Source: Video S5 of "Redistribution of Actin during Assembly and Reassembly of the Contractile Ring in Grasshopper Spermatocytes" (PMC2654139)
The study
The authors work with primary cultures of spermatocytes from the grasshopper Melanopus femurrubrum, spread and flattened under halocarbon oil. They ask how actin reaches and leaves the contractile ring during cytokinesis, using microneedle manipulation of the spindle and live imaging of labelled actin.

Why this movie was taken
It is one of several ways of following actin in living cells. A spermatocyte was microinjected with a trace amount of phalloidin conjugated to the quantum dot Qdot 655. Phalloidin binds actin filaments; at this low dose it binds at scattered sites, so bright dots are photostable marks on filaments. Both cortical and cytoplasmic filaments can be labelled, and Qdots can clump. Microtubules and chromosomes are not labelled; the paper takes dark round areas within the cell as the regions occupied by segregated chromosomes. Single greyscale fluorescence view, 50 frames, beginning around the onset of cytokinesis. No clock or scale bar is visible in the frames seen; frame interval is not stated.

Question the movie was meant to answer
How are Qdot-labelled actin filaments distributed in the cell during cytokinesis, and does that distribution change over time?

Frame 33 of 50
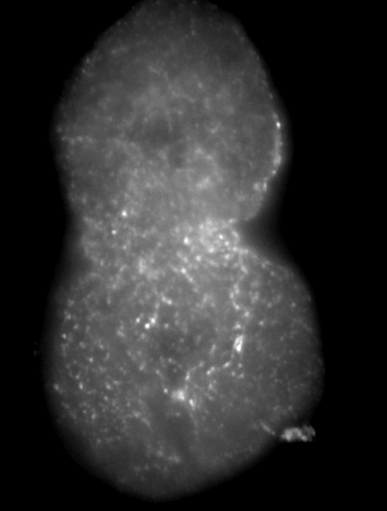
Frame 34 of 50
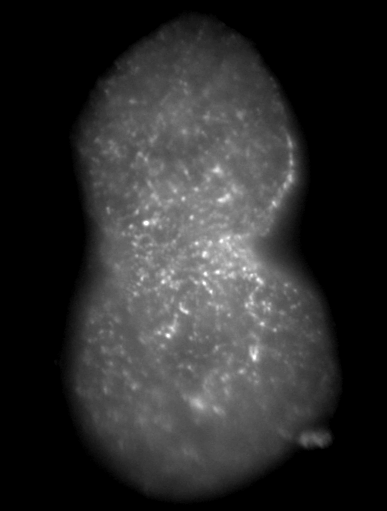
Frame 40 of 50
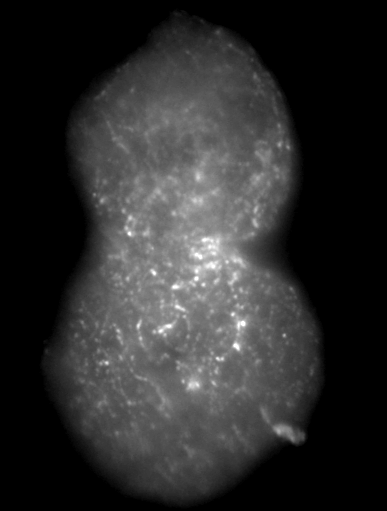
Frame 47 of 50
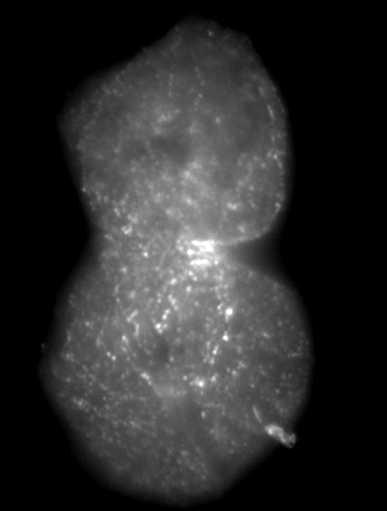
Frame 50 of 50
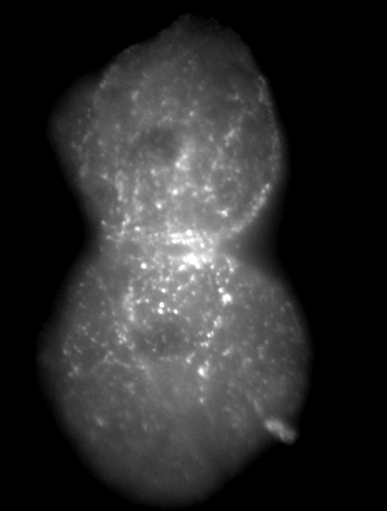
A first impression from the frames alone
Labelled actin outlines a half-spindle-shaped cage in one daughter. Seen: two beaded rows flank the chromosome area, meet near the pole-side clump and reach toward the furrow, with a third row nearer the midline pointing at the ring. The other daughter shows no comparable outline at the same time. The notes treated these rows separately; together they resemble half a spindle. Inference: filaments may be bound to, or travelling along, spindle remnant microtubules toward their plus ends, which would bring cytoplasmic actin to the ring alongside any cortical flow. An alternative is actin packed passively against an excluded spindle volume, with the other daughter's outline out of focus.

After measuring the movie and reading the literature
Actin dots outline half of a leftover spindle
In one dividing grasshopper sperm-forming cell, two lines of labelled actin dots run beside the chromosomes of one daughter toward the cleavage furrow, a spindle-like pattern the authors had already marked in their own figure, and the dots in these lines do not move toward the furrow measurably faster than other dots nearby.

What would decide the cause cannot be done here: there is no tubulin channel, no focal stack and no microtubule-loss experiment in this movie. The one test of transport that could be run gave no support.

What is seen is narrower than a cage. In 1 daughter of 1 cell, a strong beaded row runs from a clump behind the chromosomes to the furrow, and a shorter row points from the chromosome area to the ring. Each beat random placements of its own curve in 5 of 5 frames between 41 and 48, though curves drawn by eye flatter the result. The left flank, needed for a half-spindle, was at chance in 5 of 5.

The other daughter matters. It was defocused in frames 41-48, so its lack of outline there is uninformative. But mirrored curves also found nothing at frames 2 and 12, when it was in better focus, or at frame 50; 1 of 21 tests passed, as chance would give. Short strings seen by eye at frame 50 are unconfirmed. Defocus or a true difference between daughters both remain possible.

In S7, one straight row beside the spindle repeated in 4 of 4 frames, without an outline; some rows there border mitochondrial bundles. S6 showed nothing comparable by eye.

Relative to the ring, row dots approached at 0.84 pixels per frame and other dots in the daughter at 1.07 (p=0.30); only 6 of 22 row dots beat the off-row median, and debris outside the cell moved at 0.98. Planted moving dots showed extra speed would be caught on the right row but not reliably elsewhere, and the pooled test leans toward slow. Fast transport along the right row is therefore unlikely; slow or occasional transport is open. Actin on or packed against the spindle surface is the likeliest position, by inference from fixed cells and isolated microtubules in the same paper, while mitochondria and cortical overlap remain rivals.

The paper already reports the pattern. Figure 4 shows this cell with asterisks at 22, 24 and 36 minutes, the last resembling these frames, and the text describes a spindle-like diamond, filaments along its edges, focal-plane dependence, cortical overlap and dot clumping. What is left is a small detail of one cell, so interest is low.

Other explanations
The first two overlap the best explanation, so figures do not sum to 1. 1) Passive packing against the volume of spindle, chromosomes and mitochondria: about 35%. For: rows move with the daughter and with outside debris. Against: the midline row lies inside the outline. 2) Actin on elongated mitochondria flanking the spindle: about 20%. For: in S7 some Qdot rows border the green mitochondrial bundles, and the authors raise actin bound to mitochondria. Against: no mitochondrial channel here. 3) Cortical filaments seen in projection: about 20%. For: the legend warns that a cortical-flow pattern is superimposed. Against: the right row bends around the chromosome area. 4) Chance alignment: unlikely for the right and midline rows (5 of 5 frames each), not excluded for the left row. 5) True difference between daughters: not resolved, about 20%. For: no outline in the upper daughter at frames 2, 12, 36 or 50. Against: earlier frames are an earlier stage, frames 41-48 are defocused there, and mirrored curves may not fit. 6) Qdot clumping exaggerating the beads: likely contributes; the authors say dots in S5 grow.

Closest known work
Nearest opened: PMC2654139, the source paper: same cell, same movie, same spindle-shaped pattern and same proposed microtubule-track explanation. Left as new: only the separate mention of the late rows in one daughter and the lack of measurable extra speed along them. PMC8870657 (passages opened): review of Drosophila spermatocyte cytokinesis, interdependence of central spindle and F-actin ring; no such outline in the passages read. Search abstracts only, not opened: PMC4191959 (ring-like F-actin around the HeLa mitotic spindle), PMC8077531 (F-actin cage round the mouse oocyte spindle), PMC4812650 (mitochondria moved to the furrow along microtubules in HeLa).

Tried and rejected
Row-specific transport: no excess toward the ring in frames 43-49 or 39-49. Synthetic dots added to the rows raised right-row speed from 0.61 to 1.14, 1.48 and 2.07 px/frame for 0.6, 1.2 and 2.0 added, but the pooled contrast stayed non-significant even at 2.0 (p=0.21) and the left and midline rows recovered little, so those negatives are weak; with zero added motion the pooled contrast came out falsely slow (p=0.006), so the test is also biased toward slow rows. An apparent slowness of row dots in frames 22-33 (p=0.047) vanished after subtracting ring drift (p=0.86). My earlier claim that focus explains the other daughter's lack of outline was not upheld by the mirrored test and is withdrawn as a conclusion. Velocities are in px/frame because the frame interval is not stated. A check failed on a syntax error.

